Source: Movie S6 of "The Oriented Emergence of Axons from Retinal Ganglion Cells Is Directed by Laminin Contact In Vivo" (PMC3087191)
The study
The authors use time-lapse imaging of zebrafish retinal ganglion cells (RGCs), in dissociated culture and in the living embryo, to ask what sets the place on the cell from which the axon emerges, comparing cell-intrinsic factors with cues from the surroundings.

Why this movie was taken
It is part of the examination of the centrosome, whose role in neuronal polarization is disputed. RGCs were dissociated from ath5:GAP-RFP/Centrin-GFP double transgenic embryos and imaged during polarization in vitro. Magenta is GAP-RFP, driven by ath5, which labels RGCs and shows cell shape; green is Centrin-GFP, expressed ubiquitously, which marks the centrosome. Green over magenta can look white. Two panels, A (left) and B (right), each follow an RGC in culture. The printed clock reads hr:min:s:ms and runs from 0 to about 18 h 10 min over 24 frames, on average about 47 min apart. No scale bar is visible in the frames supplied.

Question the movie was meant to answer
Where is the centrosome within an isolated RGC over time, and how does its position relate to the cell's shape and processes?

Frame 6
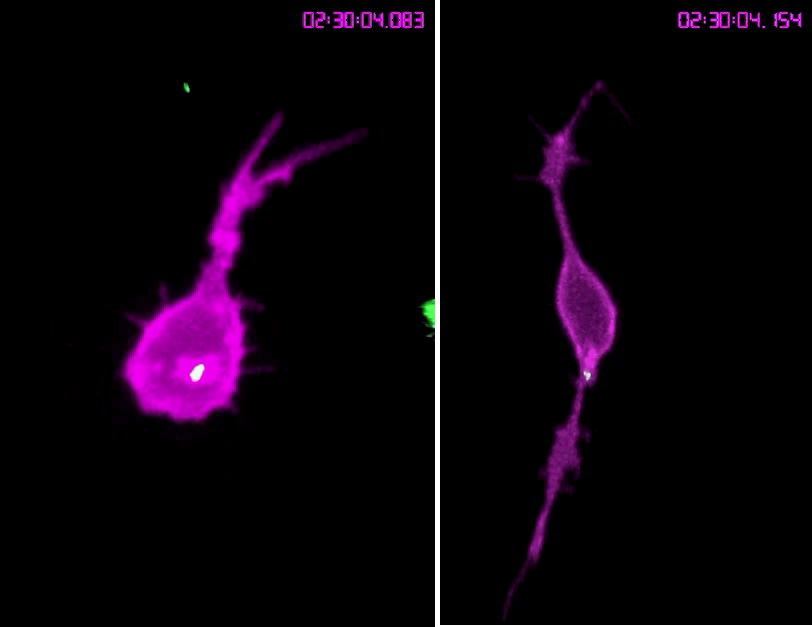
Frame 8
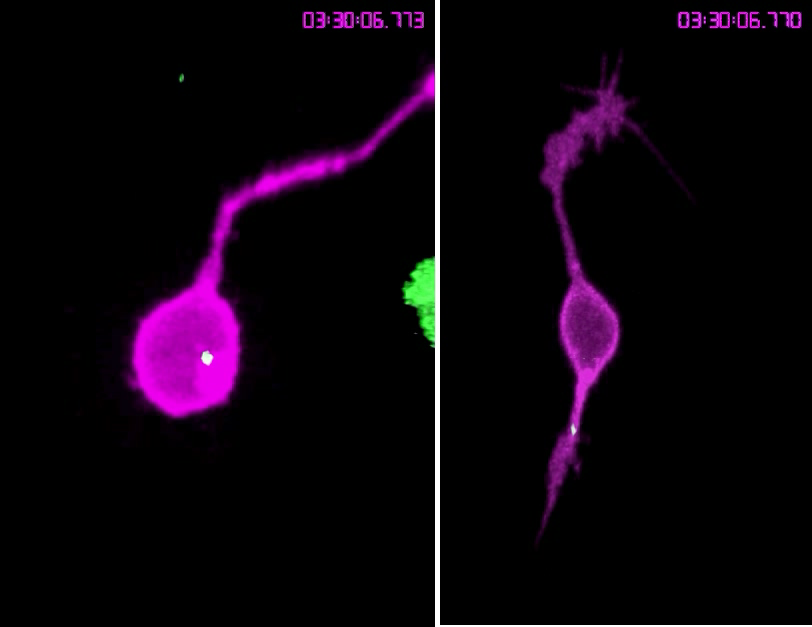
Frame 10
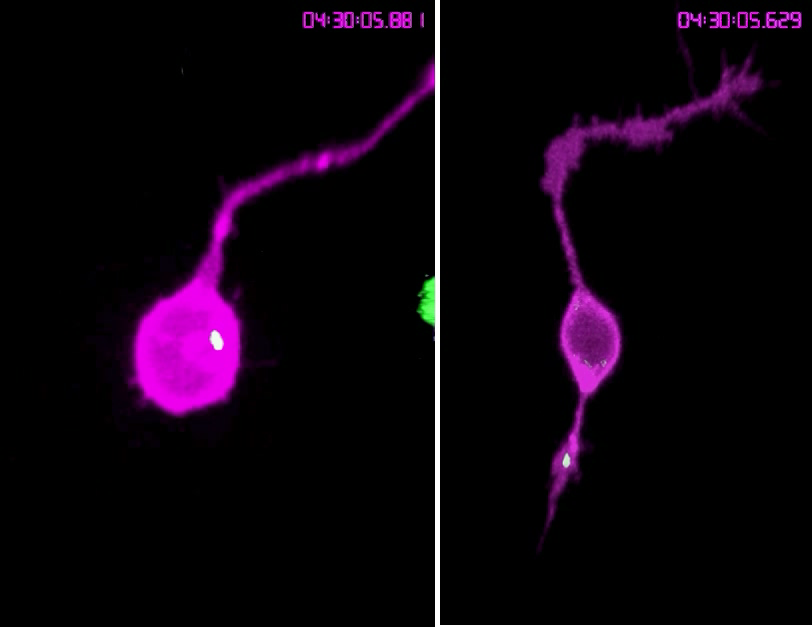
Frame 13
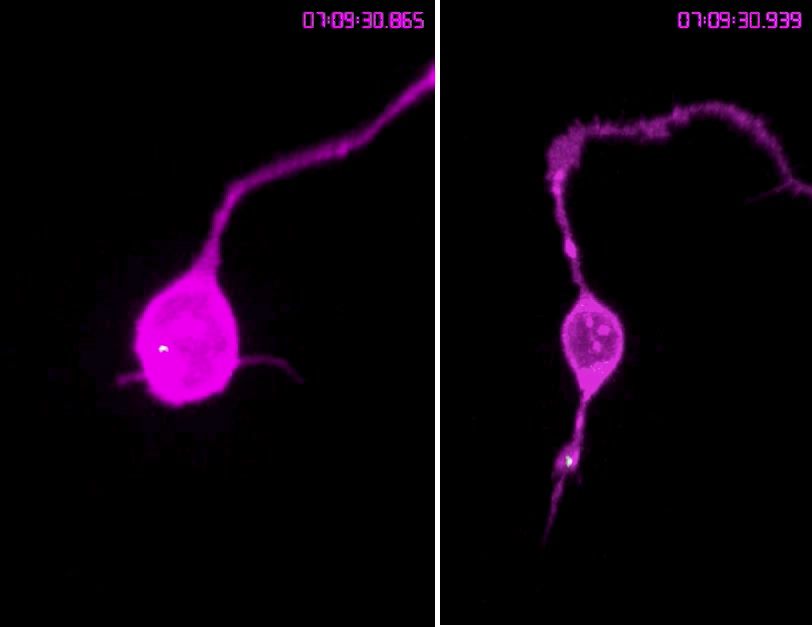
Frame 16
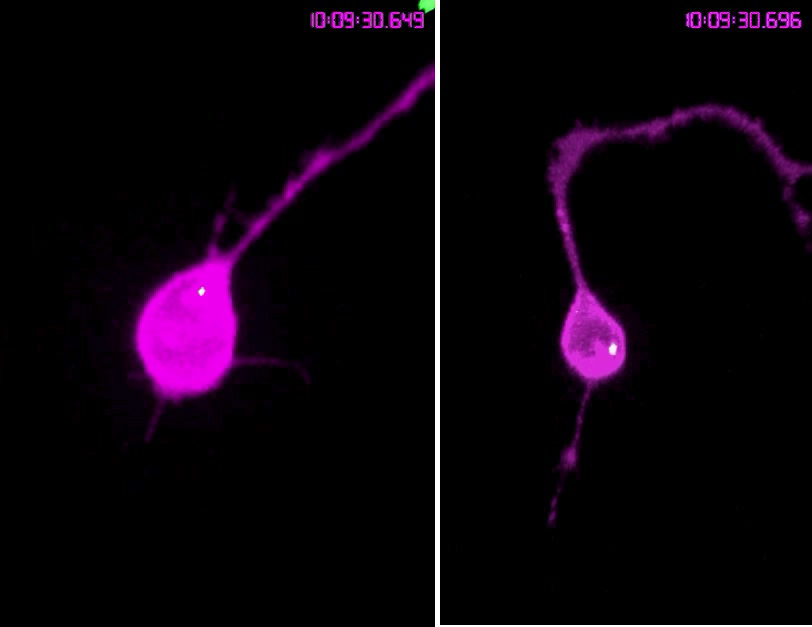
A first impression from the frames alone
The centrosome leaves the soma, travels into the non-favoured process, and returns hours later without the soma following. Seen: Centrin-GFP is at the lower base until 3:00, inside the lower process by 3:30, in or near its swelling until about 7:09, closer to the soma at 8:09 and 9:09, and in the soma by 10:09. The soma barely follows, and the opposite process does the elongating. It also steps back at 5:00 and out again by 6:09. Known: in vivo the RGC centrosome sits at the tip of the retracting apical process (PMC1636330). Inference: an apical-like programme may be partly replayed without tissue, or opposing microtubule forces may be pulling the centrosome back and forth.

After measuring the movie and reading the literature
Centrosome wanders into a losing neurite and returns
In one isolated fish retinal neuron the centrosome spends about six hours in the process that does not become the axon and then returns to the cell body, which the source paper already shows as an example of centrosomes that move around and sometimes dart into neurites in culture.

Untested first: no movie here carries an apical, nuclear, Golgi or microtubule marker beside the centrosome, so the cause of the excursion cannot be decided. What follows is one excursion in one of two cultured cells.

In panel B a newborn retinal ganglion cell sits between two processes, and the upper one becomes the axon. The Centrin-GFP spot is in the narrow neck of the lower process from about 1:30, moves clearly into the process by 3:30, and at 4:30 is 64 px (roughly 6 um by eye from the figure's bar) beyond the soma edge. It steps back at 5:00, is out again by 6:09, nearer at 8:09 and 9:09, and in the soma at 10:09. Local cell width at the spot separates the two places cleanly: 15-30 px in 8 of 8 frames from 3:30 to 9:09, 61-72 px in 9 of 9 frames after. A landmark on the axon is too steady for drift to explain this. The soma shifts only about 26 px while the upper process enlarges, though at 1:00 it had lunged into the same lower process and come back. The observation stands.

The interpretation, a partial apical replay or opposing microtubule pulls, cannot be told. In living retina the centrosome stays at the tip of the retracting apical process opposite the axon. Here it is on the matching side for about 7.5 h, which favours that idea, but it is not at the tip, reverses, and later roams the soma. Panel A stays in the soma in 23 of 23 detected frames. In the one laminin-bead cell of S9 the centrosome enters the neck of the future axon, so entry is not confined to losing processes. I favour loosely anchored, mostly undirected movement, about 60%, with apical replay about 20% and an aborted migration-like step about 15%.

The swelling's membrane label falls from 217 to 124 when the centrosome leaves, but total red in the panel also fell by about 15%, so a membrane pool travelling with the centrosome is only suggested.

The source paper already has the event. Fig. 4B is this cell, arrow in the lower process at 04:00 and in the soma from 10:09, and the text says centrosomes were seen 'darting into neurites'. What remains is detail from one cell: a stay of about six hours, one reversal, and a soma that scarcely follows. The finding is sound but ordinary within its source.

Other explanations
1. Partial replay of an apical-like programme (lower process = former apical process). About 20%, raised from 15% because the spot is on that side from 1:30. For: axon forms opposite; lower process shortens; in vivo the centrosome stays with the retracting apical tip in 20 of 20 cells. Against: spot starts inside the soma at 0:00, sits in the proximal part and swelling and not at the tip, reverses, and later is anywhere in the soma. Test needed: Par3 or another apical marker, and knowledge of which process was apical; cannot be run here.

2. Aborted nucleokinesis-like cycle: centrosome advances into a swelling, nucleus does not follow. About 15%. For: described first step of neuronal nucleokinesis; soma moves about 2 um towards the spot and back on its return; soma had lunged into this process at 1:00. Against: no completed cycle after entry; drift and shape change may give the 2 um. Test needed: nuclear marker at minutes; cannot be run here.

3. Passive carriage with retracting cytoplasm or membrane. May contribute to any of the above. For: swelling GAP-RFP falls when the spot leaves. Against: the spot moves outward while the process shortens; whole-panel red also fell.

4. Artefact (aggregate, other cell's spot, drift, focus). About 3%. For: no gamma-tubulin stain. Against: one compact spot in all 24 frames, no persistent second soma spot, near-stable landmark, no repeated frames. Against my reading: weak extra green objects in the cell at f9, f10, f12, f13, much dimmer and not persistent; likely red crosstalk, untested.

5. Opposing microtubule forces: a mechanism compatible with 1-3; untested.

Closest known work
Nearest: PMC3087191 (opened), the same cell and event. Left as new: only descriptive detail from 1 cell (about 6 h stay, one reversal, about 2 um soma shift, GAP-RFP dimming).

PMC1636330 (opened, passages): in vivo the RGC centrosome stays at the tip of the retracting apical process, opposite the axon, 20 of 20 cells. Same side relation; differs in being at the tip and without return trips.

PMC4522564 (opened, passages): cultured mouse MGE interneurons; centrosome can migrate far from the resting nucleus with Golgi and ER, rarely enters a process on N-cadherin, and is uncoordinated with the nucleus when cadherin is invalidated. Same kind of uncoupling; migrating cell, different species.

PMC3728923 (opened, passages): review; centrosome advances into a swelling, then the nucleus follows. Here it does not.

PMC4823885 (opened, passages): cilia in zebrafish RGCs; no cultured-RGC centrosome excursion found.

PMC13538037 and PMC9635824 (opened, keyword check only): no relevant centrosome passage.

PMC4289176 (search listing only, not opened): organelle movement before nucleokinesis in granule neurons.

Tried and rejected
- Drift as the cause of the excursion: rejected with the axon-bend landmark, which shifts at most about 10 px over f8-f16.
- Repeated frames: none.
- 'Left the rounded soma only at 3:30': narrowed; local width puts the spot in the neck from about 1:30.
- 'Centrosome entry cannot have caused the decline of the lower process', as in my first version: withdrawn as too strong. Shortening precedes the 3:30 move but follows arrival at the neck; cause is untested.
- 'Excursions only into losing processes': not supported; S9 enters the future axon. The S9 soma mask fused with the neck, so width was used instead.
- S7B as a repeat: not used, two bulbs may be two cells.
- GAP-RFP cap as a Golgi readout: not claimed, no marker.
- First width script failed, rerun as a check.
- Cannot be run here: gamma-tubulin, apical marker, nuclear marker, EB3, dynein inhibition, minute-scale sampling.

